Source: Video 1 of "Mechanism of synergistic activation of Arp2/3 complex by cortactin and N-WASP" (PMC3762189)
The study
The authors use purified proteins, bulk polymerization assays, TIRF microscopy and mathematical modelling to ask how two types of nucleation promoting factor, N-WASP and cortactin, act together on Arp2/3 complex, which nucleates new actin filaments from the sides of existing ones.

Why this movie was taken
It belongs to a cortactin concentration series and shows a high concentration. No cells are present. The reaction contains 1 µM actin (33% Oregon-Green labelled), 10 nM bovine Arp2/3 complex, 50 nM GST-VCA (the N-WASP activating region dimerized by GST) and 1 µM mouse cortactin. Only actin is fluorescent (488 nm, shown white on black); the other proteins are not visible. The methods describe PEG-coated chambers with filaments tethered through biotinylated myosin. Single panel, 100× final magnification, 100 ms exposure, stated frame rate 1 frame per second. The frames carry no clock or scale bar, and the delay between mixing and the first frame is not given.

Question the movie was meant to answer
How does actin assemble over time, and in what arrangement, with this high cortactin concentration present?

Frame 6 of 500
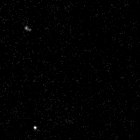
This is a purified actin assembly system. Actin monomers join into filaments that grow mainly at their barbed ends, but starting a filament is slow because dimers and trimers fall apart. Arp2/3 complex bypasses that step by holding two actin-related subunits as a template on the side of an existing filament, from which a branch grows at about 70°. It is nearly inactive alone: the dimeric VCA delivers actin monomers and drives its activating shape change, while cortactin, a weak activator by itself, binds both Arp2/3 complex and filaments. Other work indicates that VCA must leave before the branch can elongate, so cortactin might speed its release; at 1 µM, it might also compete with VCA or coat filament sides. Because branching needs a mother filament, assembly should begin slowly and then feed on itself.

At this point actin is still almost entirely unassembled, or at least no filament network has reached the surface. Only two compact actin-rich spots stand out, one slightly elongated; they could be small early clusters or labelled aggregates, and a single frame cannot tell. The speckle elsewhere, visible only after strong brightening, is mostly noise, perhaps with some unpolymerized actin, and I would not read its short streaks as filaments.

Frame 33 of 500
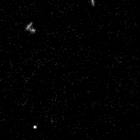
Actin is now assembling at one site, while most of the surface remains free of filaments, as expected if starting mother filaments still limits the reaction. The elongated spot has gradually spread into two short arms, so it was a live seed rather than an inert aggregate. Both arms were already drawn out by about frame 28; the second one looks like a compact lump only at this instant, probably because it has tilted. At 1 µM actin, known barbed-end rates predict under a micrometre of growth over these 27 frames (about 27 s), consistent with such a small change. The V shape could be an early Arp2/3 branch, but two overlapping filaments would look the same at this size.

The round spot has not grown, which favours an aggregate or a stalled particle. Another filament appeared abruptly at the field's edge between frames 10 and 14, so it probably formed elsewhere and landed. Its visible length then varied and fell, more likely from movement across the edge or out of the TIRF layer than from disassembly, since actin is well above its critical concentration. Cortactin's effect cannot yet be judged.

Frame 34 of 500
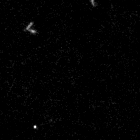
The actin assembly is moving here rather than measurably growing. In this one frame (about 1 s), the lump has reopened into the second arm, which was already drawn out a few seconds earlier. Barbed-end addition at 1 µM actin should supply only about 10 subunits per second, or roughly 30 nm, too little to resolve. Thermal motion probably swings a loosely tethered filament in and out of the plane of the thin TIRF layer, so the lump was a filament seen briefly in an unfavourable orientation.

The arms meet near their ends at roughly 70°, which allows an Arp2/3 branch. Staying close while one arm moves also fits a physical link, but one projected angle cannot exclude a chance crossing or two filaments stuck together. The second arm's brighter middle could be overlapping filaments or a short extra branch.

The round spot and the edge filament show no clear growth, and no new filament has appeared, so mother filaments remain scarce.

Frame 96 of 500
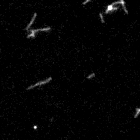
Actin has moved from scarce seeds to steady elongation with early branching. Over about 62 s the V's first arm roughly doubled and its second arm nearly tripled. Their far ends advanced while the bases stayed near the vertex, so the barbed ends probably point outward, and the second arm grew at a constant rate, as expected while monomer is plentiful. Within a few seconds of frame 34 a spur showed on that arm, the best candidate yet for an Arp2/3 daughter. It lengthened briefly and paused; from about frame 75 a bump near its lower end grew away to the side at a steep angle. That looks like a branch on a branch, already within the first 100 s. A narrow dim gap between the V's two arms comes and goes while they stay close together, so the V itself remains an uncertain branch.

New filaments are also accumulating, so mother filaments are less scarce. One landed already long at about frame 42, then lengthened while swinging and bending on loose tethers. A dense actin cluster arrived abruptly near the edge at about frame 60 and extended filaments, consistent with branching or an aggregate carrying many seeds. The round spot remains inert. Without other concentrations, none of this can be credited to cortactin.

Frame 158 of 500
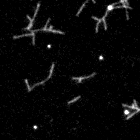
Arp2/3 branching is now clearly adding filaments: daughters emerge on actin already in view and elongate while staying attached. On both arms of the V, small side bumps became branches leaning toward the growing end at roughly 60–80°, as expected when Arp2/3 complex templates a barbed end on a mother's side. The curved filament formed a branch near its non-growing, probably pointed end as its opposite end kept extending. A short separate filament swung against the dense cluster at about frame 105 and then branched into a fork, and the small central filament gained a stub.

Beneath the V, the filament born on the spur grew steadily outward, nearly opposite to the second arm, while the spur itself resumed growth downward. Both stayed joined to the arm, so three generations of filament probably coexist here.

The V's second arm grows as fast as before, so monomer is not obviously limiting. More round spots arrived abruptly without sprouting filaments, favouring aggregates. In the last two seconds filaments and inert spots brighten together, an imaging change rather than added actin. Abundant branching shows that 1 µM cortactin does not block VCA-driven Arp2/3 activity, but not whether it enhances it.

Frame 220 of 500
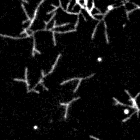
Actin assembly is now feeding on itself: daughter filaments are acting as mothers, so Arp2/3 complex is building branches on branches in several trees. The clearest lineage is on the curved filament, whose first daughter sprouted a side bump at about frame 176 that grew into a granddaughter. The spur beneath the V also forked near its growing tip, adding to the side filament it already carried.

The curved mother gained several more branches along its older part, so branching is not confined to freshly added actin. The lone short filament grew from one end and became a Y. Existing branches kept lengthening at about the earlier rate and the ones I can follow stayed attached, so monomer still seems ample.

Not all the gain is local growth. The dense network at the field's edge built up within a few seconds around frame 185, probably partly by moving in, and a filament crossing the V's second arm appeared at nearly full length in about 2 s, so it swung down or landed. Part of the overall brightening is also imaging, since the inert spot brightened too. The round spot below the V vanished abruptly, as a detaching aggregate would. Cortactin may be stabilizing junctions, as other work shows, but this movie alone cannot test that.

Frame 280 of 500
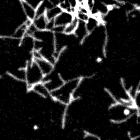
Actin is turning from separate branched trees into a connected-looking network, because each new barbed end grows outward while Arp2/3 complex keeps adding branches. The curved filament produced two side bumps about 10 s apart on its younger part. Both lengthened, leaning toward its advancing tip, which again fits daughters on a mother of known polarity. The V's second arm gained one such daughter, the central filament gained a branch near its left end, and the curved filament's first daughter gained another late on. Tips I can follow advance about as fast as the V's arm did in the first 100 s, so monomer depletion is not evident.

Daughters of neighbouring trees now reach one another: the curved filament's tree meets the spur below the V and later the Y, and the central filament's daughter also meets the Y. These later contacts are probably crossings, so a junction no longer implies branching unless its birth was seen.

In the upper network, the V's tip and filaments hanging beside it gathered within about 30 s into a thick curved strand, too fast for growth alone. Sideways association or overlap is likely; whether cortactin contributes is untested. One filament nearby swung sharply, so tethering remains loose. The whole field dimmed and rebounded over the last 8 s, so the extra brightness now is imaging rather than actin.

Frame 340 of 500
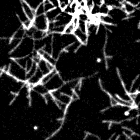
Arp2/3 complex is still creating barbed ends, now on very recent actin: the lone filament below the upper network and a curved one near the right-hand cluster each bear a daughter close to where their tips ended 60 s ago. These mother segments were only about 20–30 s old when the daughters appeared, though older segments branch too. The long filament below the central tree also gained a side branch while extending out of view.

The lone filament's tip still advances steadily, but about a fifth slower than before frame 300, and a straight filament of the right-hand cluster slows slightly too. That may be the first hint that free monomer is falling. Older stretches look fainter, partly because frame 280 was briefly over-bright and perhaps also from photobleaching or lifting out of the TIRF layer; disassembly need not be invoked.

Delivery and association are adding to branching. At about frames 295–299 the left tree's outer arm brightened along its length and two long filaments appeared at its base, within about 4 s. Growth cannot do that, so branched actin probably landed or swung down onto the tree, giving it a star shape. The upper network's curved strand opened into straighter strands, showing that its arrangement isn't fixed. Cortactin's role in either remains untested here.

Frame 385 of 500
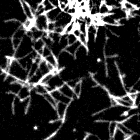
Actin keeps elongating while Arp2/3 complex adds branches, and the trees are becoming joined by contact as well as by descent. On the lone filament, mother and daughter tips advanced by similar amounts over these 45 s and stayed attached, but the mother now grows about a third slower than it did before frame 300. A falling monomer pool would explain this, since every new barbed end draws on it, though I am following only a few tips. A curved filament rising from the right-hand cluster gained a side branch and a forked tip on recent actin, and its neighbour gained a bump on its side. Several stubs also emerged from the upper network's older connecting strand. Beside that cluster, a short filament began to extend from the edge of a round spot, so the spot may carry a seed or the filament may pass behind it.

One central-tree filament grew down to the long filament beneath it, creating a junction that is contact rather than branching. Links are also being lost: the strand from the left tree to the central tree, and the faint older end of the central filament, dimmed, probably by moving out of the TIRF layer or bleaching, though breakage is possible. The V's base condensed into a bright node as its loose arms swung and bent, so association adds to growth there. Cortactin's contribution remains unresolved.

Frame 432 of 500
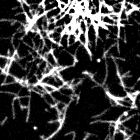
Actin assembly is closing gaps between trees, as elongating tips meet neighbouring filaments. Two curved filaments hanging from the upper network swung together and overlapped at their ends. An outward-growing strand of the left tree touched them briefly at about frame 420, drew back, and met them again over the last 8 s or so. This junction is a contact, since its partners existed beforehand, and it can break. The lone filament's mother tip likewise grew and swung down onto the curved filament near the right-hand cluster.

Arp2/3 branching continues too: the side bump on that cluster's straight filament grew into a small fan of short branches, suggesting a daughter had itself branched or that branches started close together. Followable tips keep advancing, but the lower star's long arm is slower than earlier in its own growth, again consistent with a shrinking monomer pool.

Delivery from solution also contributes. A long filament appeared beside the upper network within a few seconds near frame 427, far too fast for barbed-end growth, so it probably landed or swung into the TIRF layer. The filament extending from the right-hand round spot grew into the star forming below it. The lone filament's older end faded as an angled strand appeared beside it, which could be reorientation rather than a new branch. Cortactin's part remains untested here.

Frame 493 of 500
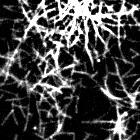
Actin's arrangement is now being reshaped by contact and movement as much as by branching. A thick strand joined the upper network to the merged left and central trees within a few seconds near frame 486, and another linked the V's bright node to the cluster below it near frame 480. Barbed ends cannot add that much actin so quickly, so existing filaments probably swung in, settled or associated sideways. Meanwhile, the curved filaments that the left tree had reached beneath the upper network have faded, so that contact did not last as a bridge.

Growth continues underneath, but slowly: the lower star's long arm advances steadily at only a little over half the rate filaments showed in the first few minutes, and a short branch on the same star grows about as slowly. Unassembled actin therefore seems to be running down without being exhausted, as expected when many branches share one pool. The star itself thickened abruptly between about frames 480 and 483 and gained a strand toward the right-hand cluster, suggesting branched actin arriving from solution or dropping into the TIRF layer.

With cortactin at 1 µM, actin has thus formed a dense, interconnected branched network, but its specific contribution needs the other concentrations.

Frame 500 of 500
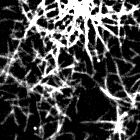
The actin network is mostly holding its form while its loose parts keep moving, as expected over about 7 s, when barbed ends should each add no more than about 0.2 µm even at the full 1 µM actin, and less at their present slower pace. The thick strands that recently joined the upper network to the merged trees, and the V's node to the cluster below, are still in place. Those connections have therefore lasted longer than a passing swing, though what holds them is unknown.

Thin filaments inside the left tree shift from second to second, and a filament at the lower edge bends from an angled shape into a curve, so tethering remains sparse. The upper network's hanging tip now appears to meet the short fork below it, probably through slight growth plus swinging of the fork's arm; this is contact, not a new branch. The lower star's long arm advances only slightly. The isolated round spot near the lower edge still bears no filament of its own.

The movie ends with branched trees tied together by contact, and with tips still growing but more slowly than early on, so monomer is probably partly used up. Cortactin's effect remains a matter for the concentration series.

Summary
Arp2/3 complex, activated by GST-VCA, starts actin filaments as branches on existing filaments, so each new filament can become a mother for more. Cortactin is not visible here; other work shows it bridging Arp2/3 complex to the daughter filament and speeding VCA release (PMC11102864). At the stated frame rate, the surface was almost bare at 6 s, when mother filaments were scarce. By 96 s, seeds and landed filaments were elongating, and a spur on the V probably already bore its own side branch. By 158 s, daughters were emerging on filaments already in view and staying attached, and by 220 s several trees had branches on branches. From about 250 s, growing tips reached neighbouring trees, so contacts added to branching. By 385 s, recent and older actin both carried new branches, while loosely tethered filaments swung, settled and gathered into thicker strands. At 500 s, a dense, interconnected network spread across the field, with dark gaps remaining. Followable tips grew at a steady rate until about 300 s, then slowed; the late tips measured grew at little more than half the early rate, so monomer is probably being depleted. Some of the increase was actin arriving from solution or dropping into the TIRF layer, and some was imaging: the whole field brightened near 160 s and swung in brightness at 272–280 s.

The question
With 1 µM cortactin, actin assembles slowly at first, then increasingly through branches on branches, forming trees that merge into a dense, uneven network. The movie answers this clearly as a description: frame 6 shows scarce actin, 96 early growth, 158–220 branch births and further generations, 280–385 trees meeting, and 500 the final network. It only partly answers how fast: tip rates can be compared with one another, but there is no scale, the mixing delay is unknown, branches were not counted, and landing and brightness changes inflate visible actin. Cortactin's own effect is not answered. Branching proceeds at this concentration, so cortactin does not abolish it, but enhancement, partial inhibition or junction stabilization needs the lower-cortactin movies.

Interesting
1. Elongation slowed while branching continued. One filament followed for over 200 s grew evenly before 300 s and about a third slower by 385 s, and late tips were slower still. Shared use of monomer by a growing number of barbed ends is the likely cause, but only a few tips were followed and tilt or tethering could contribute. Measuring many tips together with bulk polymer in the same mix would test it.

2. Branches formed on mother segments only about 20–30 s old, and on older ones. Arp2/3 complex may therefore use actin of a range of ages. I am fairly confident of the births, but not of any age preference. Two-colour pulse-labelled mothers, with branches counted per length and age, would test it.

3. Thick strands and whole branched pieces appeared within a few seconds, too fast for elongation, and some lasted. Cortactin, dimeric VCA or myosin tethers might link filaments, or they may merely overlap. Arrival and association are likely; the cause is a guess. Omitting each component, using monomeric VCA and imaging labelled cortactin on preformed filaments would help.

4. Dense clusters grew many filaments, whereas most round spots grew none; a single filament did extend from the edge of one, possibly only passing behind it. Clusters may carry filament ends or concentrated Arp2/3 complex, while the spots may be mostly inactive aggregates. This is tentative, since clusters could have branched in solution. Ultracentrifuged actin and labelled Arp2/3 complex would distinguish these possibilities.

